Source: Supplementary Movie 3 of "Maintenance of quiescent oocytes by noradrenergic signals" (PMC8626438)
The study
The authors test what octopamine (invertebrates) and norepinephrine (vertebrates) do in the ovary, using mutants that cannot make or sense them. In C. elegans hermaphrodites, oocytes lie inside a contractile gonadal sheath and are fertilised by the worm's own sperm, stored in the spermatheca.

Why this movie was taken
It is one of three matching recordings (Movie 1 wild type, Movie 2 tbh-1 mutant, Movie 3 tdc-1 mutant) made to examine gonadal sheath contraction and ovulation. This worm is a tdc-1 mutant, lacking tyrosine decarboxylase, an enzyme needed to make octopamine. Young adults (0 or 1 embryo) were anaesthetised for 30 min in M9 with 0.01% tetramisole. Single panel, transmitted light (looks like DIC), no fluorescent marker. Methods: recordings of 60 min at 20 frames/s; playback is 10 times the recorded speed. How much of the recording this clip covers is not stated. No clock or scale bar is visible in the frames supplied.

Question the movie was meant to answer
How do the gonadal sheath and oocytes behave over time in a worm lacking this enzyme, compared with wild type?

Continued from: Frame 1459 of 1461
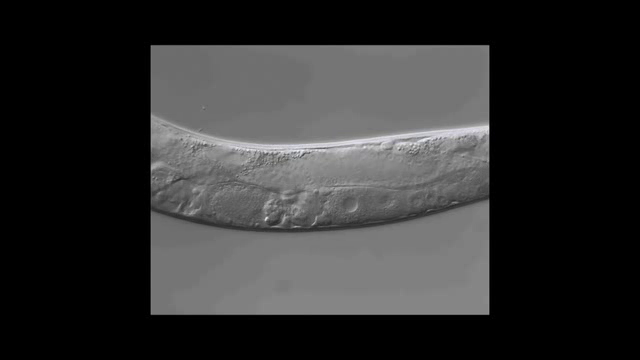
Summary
Sheath cells and the spermatheca work as linked contractile tubes: sperm signals mature the oldest oocyte, the sheath helps pull the spermatheca over it, and the spermatheca then closes and later expels it. Playback rate is not stated; at 30 frames/s, the clip covers about 8 minutes and three frames equal one second.

The most proximal oocyte had no visible nucleus at the start and rounded up by frame 367 (about 2 min). Sheath twitches, sporadic at first, became regular from about frame 190, roughly every 9 seconds, and faded near frame 480. A sustained shift then carried the younger nuclei up to one and a half nuclear diameters or more away from the spermatheca. The spermatheca was drawn toward the oocyte from about frame 390, its rims slid back over it by frame 568 (3.2 min), and the neck closed by frame 610 (3.4 min). The cell crept toward the uterus from about frame 890, began to exit near frame 1255 (7.0 min) and was out, whole, by about frame 1380 (7.7 min). The next oocyte kept its nucleus. Fertilisation was not visible.

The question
The tdc-1 mutant shows rhythmic sheath twitches, matures an oocyte, draws the spermatheca over it, closes behind it and releases it whole. Neither octopamine nor tyramine made by TDC-1 is therefore strictly needed for one transit, assuming the allele is null. The wild-type and tbh-1 movies show the same sequence, with neck closure to emptying taking roughly 3.5 to 4.5 minutes in all three, and the legends call both mutants' ovulation normal. Before entry the nuclei twitched about 7 times a minute here, against up to about 10 in wild type and 9 in tbh-1, with larger jerks in those two. With one worm each, different focus, and one measured frame per second, this is not evidence of a defect. In all three, twitching nearly stops after the neck closes. Ovulation rate needs counts from many worms.

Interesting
First, the nuclei move away from the spermatheca during ovulation, then creep back. The nearest returns to its starting place, but the third stays almost one diameter short (frames 1, 622, 754, 1213). The smooth return, without twitches, suggests elastic recoil of the sheath. The shift was smaller in wild type and tbh-1, under about one diameter. Confidence is moderate; sheath calcium imaging with nuclear tracking would test it.

Second, the oocyte's front, interior and rear begin creeping uterus-ward together (about frame 890), then the front outruns the rear (1036–1213) before the valve yields. A slow pressure rise may therefore precede opening. Confidence is moderate, because focus changes. Imaging spermathecal calcium and actomyosin would time both steps.

Third, a smooth sphere appears at the neck near frame 1110 and flattens into a strip during exit. Larger smooth bodies also appear in the wild-type spermatheca around exit, so such bodies are not peculiar to this mutant. They could be fluid pockets, swollen cells or oocyte fragments; confidence in their identity is low, and oocyte membrane and spermathecal markers would distinguish these.

